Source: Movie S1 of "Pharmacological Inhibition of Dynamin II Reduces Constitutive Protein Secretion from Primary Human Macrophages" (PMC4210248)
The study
The authors use several classes of small-molecule dynamin inhibitors on primary human macrophages, and test whether dynamin has a role in the constitutive secretion of apolipoprotein E (apoE) and other proteins.

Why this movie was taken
It is the control recording, made before any drug was added; the same cell was filmed again after 15–30 min in 30 µM MiTMAB, a dynamin inhibitor (Movie S2). The cell is a human monocyte-derived macrophage transiently transfected with apoE-GFP and cultured overnight (about 24 h). The single grey channel is the apoE-GFP signal; the paper tracks GFP-positive spots as apoE-containing vesicles. There is one panel with one cell. Imaging was live on a Zeiss LSM 780 confocal with a 63x water-immersion lens, heated stage and CO2 control. Each cell was imaged for 3–5 min; the file has 70 frames, but the exact frame interval is not stated. No clock or scale bar is seen in the first and last frames.

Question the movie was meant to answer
In an untreated macrophage, where is apoE-GFP found, and do the GFP-positive spots move, and if so how fast and in which directions?

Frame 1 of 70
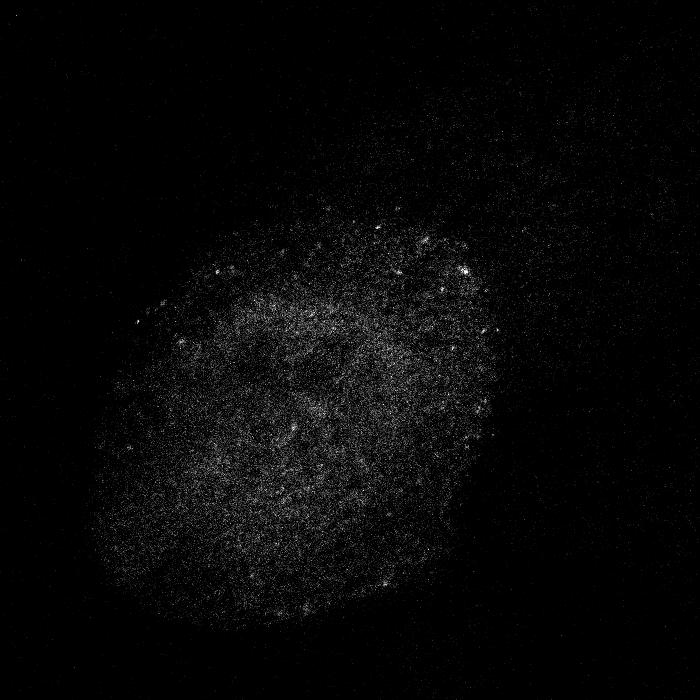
This human macrophage is caught partway through constitutive secretion, with apoE-GFP both spread through the cell body and concentrated in small spots. Macrophages make apoE continuously. It enters the ER, passes through the Golgi, and leaves in carriers that motors typically move along microtubules to the plasma membrane, where they fuse without needing a stimulus. Some apoE is instead degraded, held at the cell surface or taken back up, so a GFP spot could be an outbound carrier or an endosome or lysosome. Dynamin, a GTPase that pinches off membrane necks, is best known from endocytosis and has also been implicated in vesicle formation at the trans-Golgi. This recording sets the drug-free baseline for testing whether apoE export needs it.

The grainy haze filling most of the cell is probably apoE-GFP in the ER, perhaps with out-of-focus carriers. Dimmer patches within it may be the nucleus or vacuoles that exclude the protein, but no marker identifies them. A faint hazy patch beside the largest of them is the only hint of a Golgi, with a bright compact spot next to it. The distinct spots lie mostly near the cell margin, with a few deeper, as expected if carriers gather near the membrane before release. Low signal makes the faintest specks hard to tell from noise, and one frame cannot show whether any carrier is moving.

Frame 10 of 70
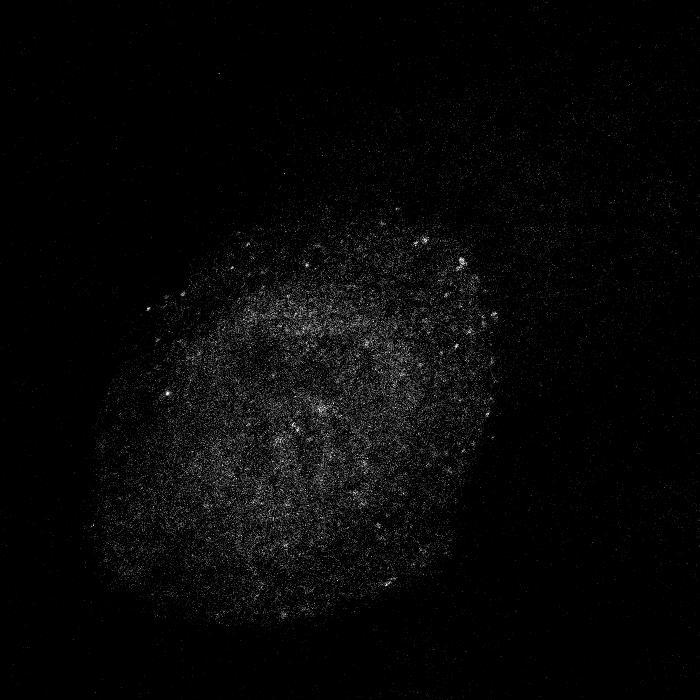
ApoE-GFP compartments behave as a mixture: some stay almost in place, others come and go within a few frames, and a few creep along paths that can be followed. One spot glides along the cell margin through most of the interval, while another, deeper below the opposite flank, moves straight outward from about frame 3 to 10, by only 3–4% of the cell's length, and then slows. Motors could carry both with pauses, since their progress is slow for continuous transport at about 1 µm/s, which would cover micrometres per frame if 70 frames span 3–5 min. Faster carriers would escape linking here.

The bright shoulder compartment shifts slightly and changes shape, briefly looking like several pieces at frame 5 before it compacts. The bright compartment deep in the cell, beside the candidate Golgi, is single through frame 6 and then looks double, as if one organelle divided or two overlapping vesicles separated. A bright spot just inside another stretch of the edge is faint at frames 7–8, bright at 9 and still there at 10. Appearance and loss may mean arrival and fusion, but also passage through the thin optical section. The cell stays put, so whole-cell movement does not explain the reshuffling.

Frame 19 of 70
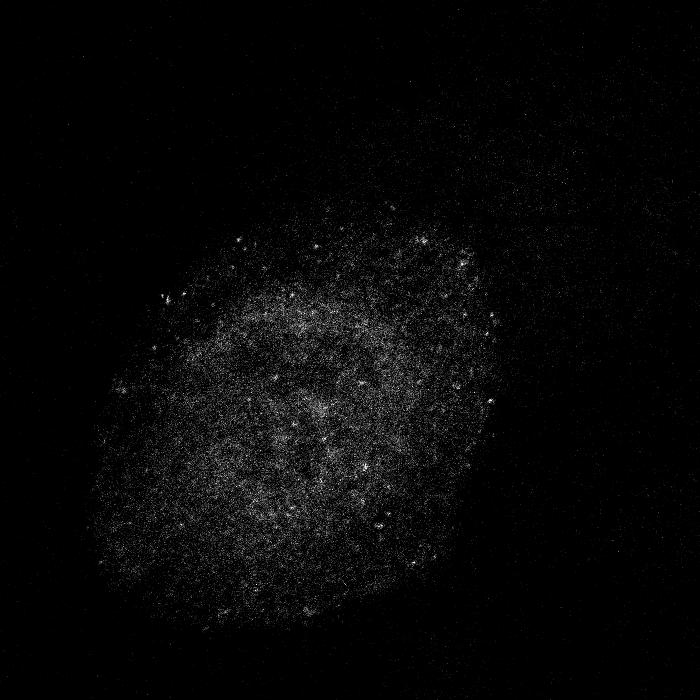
ApoE-GFP compartments keep shifting around the margin while several deeper ones stay anchored, so both behaviours persist without any stimulus. The spot gliding along the margin continues in the same direction until about frame 15, then halts beside another compartment. Its path follows the edge rather than heading across it, so not every moving compartment is making directly for the membrane. The shoulder compartment stretches around frame 13, then becomes compact and loses about a quarter of its brightness between frames 18 and 19 without leaving its site. That fits a tethered organelle changing shape, or overlapping vesicles separating; dimming alone does not show release.

The spot inside the opposite edge holds its place to about frame 16 and is gone by frame 18, never moving outward; the faint patch nearer the edge at frame 19 had flickered there while the spot was still present, so it is a separate compartment. Beside the candidate Golgi, the two parts of the doubled compartment are clearly apart by frame 17, and a further small one has appeared at the nuclear border since frame 12. The hazy juxtanuclear patch also stays put. The central haze brightens by roughly 15% while haze at the upper margin and beyond the cell weakens, which fits a slow shift of focus better than a change in synthesis or export.

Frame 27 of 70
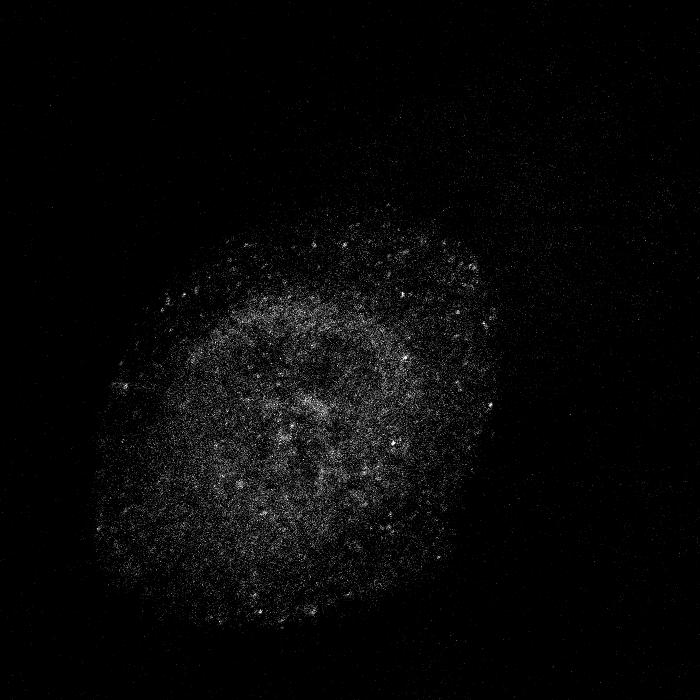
The macrophage loses its brightest apoE-GFP compartment, at the shoulder, from view: between frames 19 and 24 it dims and breaks into weak pieces, while a separate compartment appears closer to the edge and is bright by frame 26. Release, fragmentation or movement out of focus could each explain the loss, and its spread over several frames argues against a single fusion event. Below another flank, the compartment that had earlier crept outward lengthens and resolves into a pair by frames 21–22, as a dividing organelle or two separating vesicles would.

The candidate Golgi becomes clearer: the hazy patch sharpens into a short band by frames 24–27, beside a dim oval, probably the nucleus, which is bordered on its far side by an arc of ER-like haze. That position fits a juxtanuclear Golgi, although the sharpening could reflect cargo build-up or the continuing focus change, and no marker confirms it. The compartment beside the patch is still at its site, as it has been since the first frame, and brightens at frame 24, so it is a long-lived neighbour rather than a departing carrier.

Farther out, another compartment brightens almost in place from frame 23 to 27, while a second bright spot appears at the edge of the haze at frame 27. I see no carrier leave the patch and reach the margin, so export from the Golgi remains inferred.

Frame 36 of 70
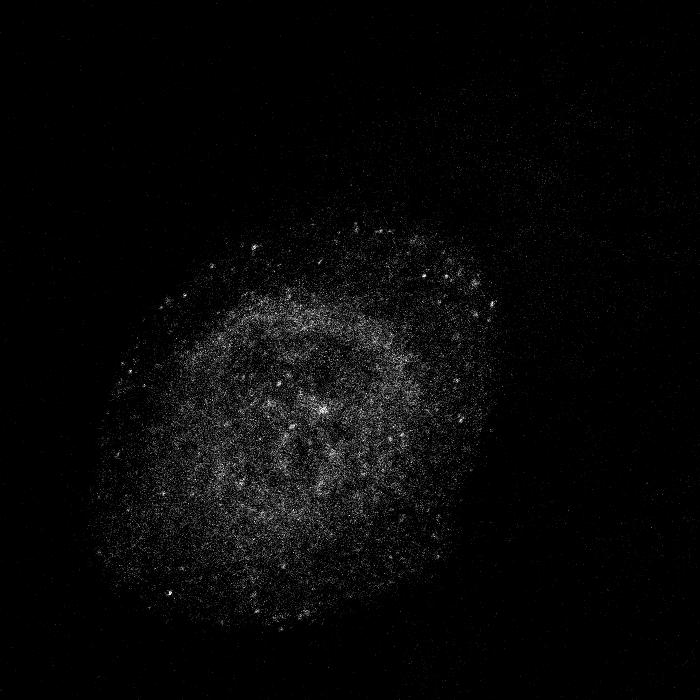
The macrophage now moves an apoE-GFP compartment outward in steps. A spot in the peripheral zone jumps toward the margin between frames 28 and 29, pauses, creeps, then jumps again by frame 35, covering about 5% of the cell's length by frame 36. Runs broken by pauses fit motor-driven transport, and the outward heading suits a secretory carrier, though a recycling endosome could take the same path. Near the shoulder edge, another spot travels from frame 32 onward mostly parallel to the margin and slightly inward, so the traffic is not all outbound.

The candidate Golgi is still elongated through about frame 31, then one end brightens into a compact focus by frame 33 that remains at frame 36. Cargo could be collecting in a trans-Golgi subdomain, but an overlapping endosome or the slow focus shift would look similar, and nothing visibly buds from it. Two small compartments flank it, one beside the patch and one at the nuclear border; they have held these sites since early in the recording. Farther out, the compartment noted at frame 27 remains near its site, with a second spot beside it.

Turnover is quicker elsewhere. The spot at the edge of the haze shifts along that edge at frame 28 and is gone by frame 29, while a bright one appears near the far margin at frame 34 and stays put through 36. Neither shows a path to release.

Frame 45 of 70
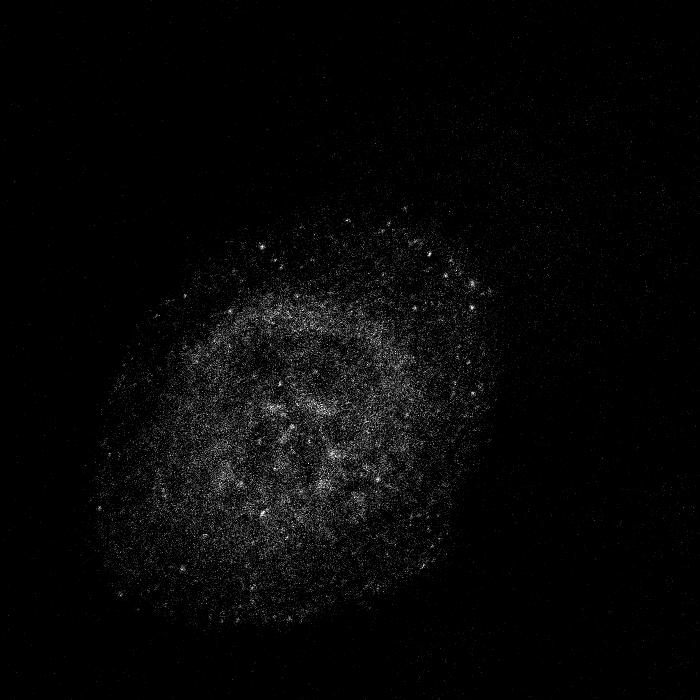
The macrophage completes one outward move of apoE-GFP. The stepping compartment jumps again at frames 38 and 41, having covered about a tenth of the cell's length since frame 28, then stops short of the margin and holds still through frame 45. If the cell is roughly 30 µm long and 70 frames span 3–5 min, it averaged 0.05–0.09 µm/s, with each jump faster than that. Arrival followed by arrest is what docking or capture in the actin-rich cortex would produce, but no fusion is seen. The spot moving along the shoulder edge also halts, at about frame 38.

The candidate Golgi now looks less like a single band and more like several linked or neighbouring elements. Its focus loosens from about frame 41, and a second patch beside it and another deeper in the cell are clearest from about frames 42–43, around a dimmer central area. In many cells, Golgi ribbons lie beside the centrosome, so this could be one ribbon cut by the optical section, though endosomes can cluster there too. I see no carrier leave.

The two flanking compartments remain in place, as does the compartment now at the shoulder, a successor to the one that faded earlier. The bright spot near the far margin is gone at frame 37, and the outer pair disappears between frames 39 and 40. Deeper in the cell, a faint compartment brightens sharply at frame 45 without moving.

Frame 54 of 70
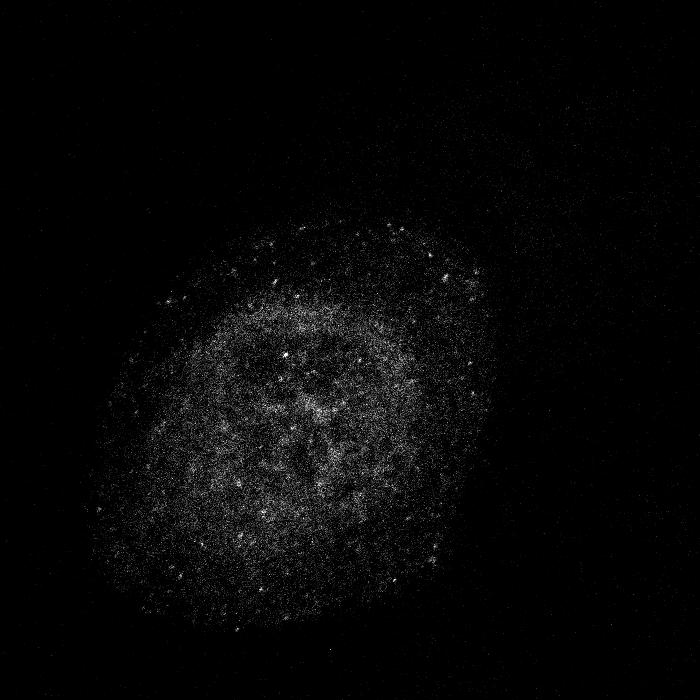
The compartment that travelled outward stays parked just inside the margin from frame 46 to 54, neither brightening progressively nor vanishing. A carrier can therefore wait after transport, as if tethered in the cortex, or this may be an endosome that never fuses; the movie cannot separate the two. Another compartment near the margin appears at frame 46, peaks at 47, then dims but keeps its site, again suggesting capture rather than immediate release.

ApoE-GFP remains in the candidate Golgi. The paired juxtanuclear patches keep their sites, and elements deeper in the cell border a dim centre most clearly at frames 51–53. This persistence fits one structure cut by the optical section better than a cluster of transient carriers, though it shows no visible budding. The two flanking compartments also stay in place. The deep bright compartment dims by frame 48, brightens at the same site by frame 51 and dips at 52. A confined organelle moving through focus would explain this, so brief disappearance is weak evidence for fusion.

A spot wanders over the probable nucleus from frame 48, shifting back and forth between frames, missing at frame 51 and brightest at 53–54. A secretory protein should not be inside the nucleus, so this vesicle probably moves above or below it, or in a nuclear fold, unless the dim oval is not the nucleus.

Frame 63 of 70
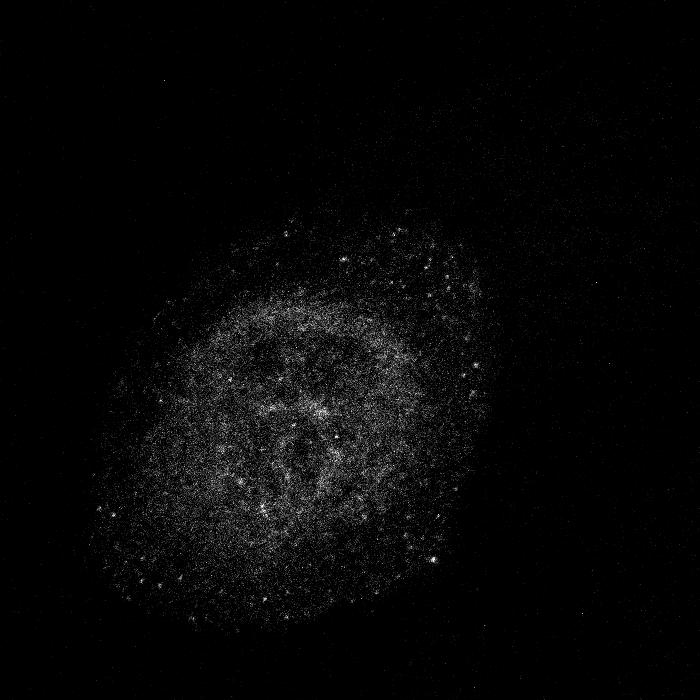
ApoE-GFP compartments show mixed fates around a stable juxtanuclear core. The compartment that had parked inside the margin fades from frame 55 and is gone by 58. Loss over two or three frames at a site near the membrane could be release, but retreat from the optical section would look the same, and no spreading signal marks a fusion. By contrast, a compartment inside the shoulder keeps its place throughout, so the periphery is not all fast turnover.

The vesicle over the probable nucleus has left its site by frame 55, when several spots sit along the nuclear border next to the candidate Golgi. One of these is a long-standing resident; the wanderer may have joined it, but the jump is too large to link. Most have faded by frame 57, leaving the resident.

The two Golgi-like patches hold their sites, and the brighter one tightens around frame 61 without visible budding. Deeper elements again border a dim centre at frame 63. A small compartment beside them appears at frame 59 and stays put to 63, while farther out a confined group looks like a short row at frames 60–61, then a brighter, elongated body. Overlap or clustering would fit better than cargo delivery, which I cannot see.

At the margin, a compartment already several frames old doubles in brightness in a single frame at 63. Arrival of another vesicle is possible, but so is a shift into focus.

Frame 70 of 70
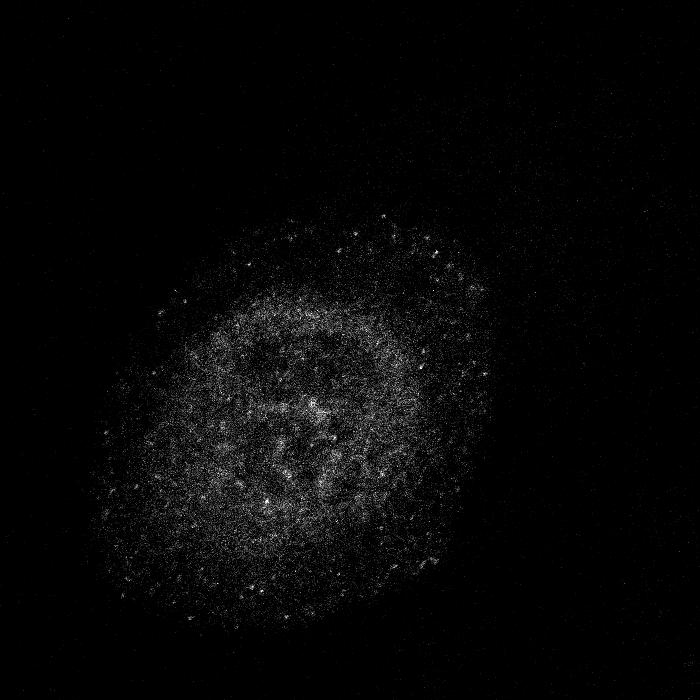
The macrophage ends its drug-free recording with one of its longest-lived peripheral apoE-GFP compartments lost abruptly. Inside the shoulder, a compartment that had not moved for more than 30 frames is joined closely by a neighbour, becomes a single bright spot at frame 66, and is gone at 67. Brightening followed by sudden loss is the closest this movie comes to a fusion event, but two vesicles overlapping and then leaving the optical section would look alike, and no spreading signal is visible. The marginal compartment that flared at frame 63 behaves differently: it drops back to its earlier brightness and flattens by frame 64, then remains to the end. Because the compartment survives, passing overlap or focus explains the flare better than complete release.

In the core, the brighter Golgi-like patch broadens by frames 67–69, then carries a compact focus at frame 70. Elements around the dim centre keep roughly their arrangement, again fitting one sectioned structure. Deeper in the cell, a long-standing compartment brightens at frames 66–69 and dims at 70 at an unchanged site, as does its neighbour more weakly.

Untreated apoE compartments are therefore heterogeneous: a few run and stop, many stay confined and others vanish. At probably 2.6–4.3 s per frame, individual slow runs can be followed, but neither a population speed nor a dominant direction emerges.

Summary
Macrophages make apoE continuously, passing it through the ER and Golgi into carriers that fuse with the plasma membrane, while some is degraded after the Golgi (PMC8917355) or taken back up. In this untreated cell, apoE-GFP forms a diffuse pool, probably ER, a juxtanuclear patch that is the candidate Golgi, and small bright spots, many near the margin. One spot glides along the margin through frame 15, and the bright shoulder compartment fades between frames 19 and 24. From frame 28 to 41 (about 0.6–1 min, if 70 frames span 3–5 min) another compartment steps outward by a tenth of the cell's length, parks inside the margin, and fades at frames 55–58. The Golgi-like patch is faint from the start, becomes a band by frames 24–27, gains a compact focus at frames 33–36, and appears as several elements from frames 42–45. A long-parked shoulder compartment brightens at frame 66 and is gone at 67. The central haze brightens by about 30% by frame 33 while haze at the upper margin nearly halves by the end. Bleaching alone would dim both, so slow focus drift probably explains part of the Golgi's emergence. Budding, fusion and release were never unambiguous.

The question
The movie answers this partly. Location is clear: apoE-GFP lies in a diffuse, ER-like pool, in juxtanuclear patches that are probably Golgi (frames 27, 36, 54, 70), and in spots, many near the margin (frames 1, 19, 36, 70). The identity of these compartments is inferred, because no organelle marker is present. Movement is shown for some: spots run and pause while the cell itself stays put, one outward (frames 28–41), others mainly along the margin (frames 1–15, 32–38), and many stay at their sites. Focus changes could produce some of the turnover. Speed is answered only roughly. The outward run averaged about 0.05–0.09 µm/s if the cell is 30 µm long, and this is a lower bound on speed within its jumps. There is no dominant direction: straight runs were no commoner overall than chance linking would give, and with probably 2.6–4.3 s between frames faster carriers would be missed.

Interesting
First, juxtanuclear apoE patches surround a dim centre, clearest in frames 42–54 and 70. This could be a Golgi ribbon near the centrosome, or clustered endosomes around a vacuole. My confidence is moderate for Golgi and low for the centrosome. Co-imaging Golgi, TGN and centrosome markers in z-stacks would test it.

Second, a compartment moved outward and then waited about 14 frames before fading. In HeLa cells, carriers travel along microtubules to restricted secretion sites near focal adhesions (PMC6605799), so this one may have been held at such a site; equally, it may be a recycling endosome, since apoE taken up by liver cells can be re-secreted from these (PMC3251589). The run is clear, its meaning uncertain. TIRF imaging with a pH-sensitive apoE tag, plus adhesion and endocytic markers, would separate these possibilities.

Third, some compartments remain nearly fixed while neighbours turn over, including the flanking pair, one present from frame 1 and the other from about frame 12, both lasting almost to the end. Tethering to actin or membrane contacts could hold them, or they could be lysosomes or storage compartments. Persistence is clear, its cause unknown. Faster volumetric tracking with LAMP1 and Rab markers, then actin or microtubule disruption, would test this.

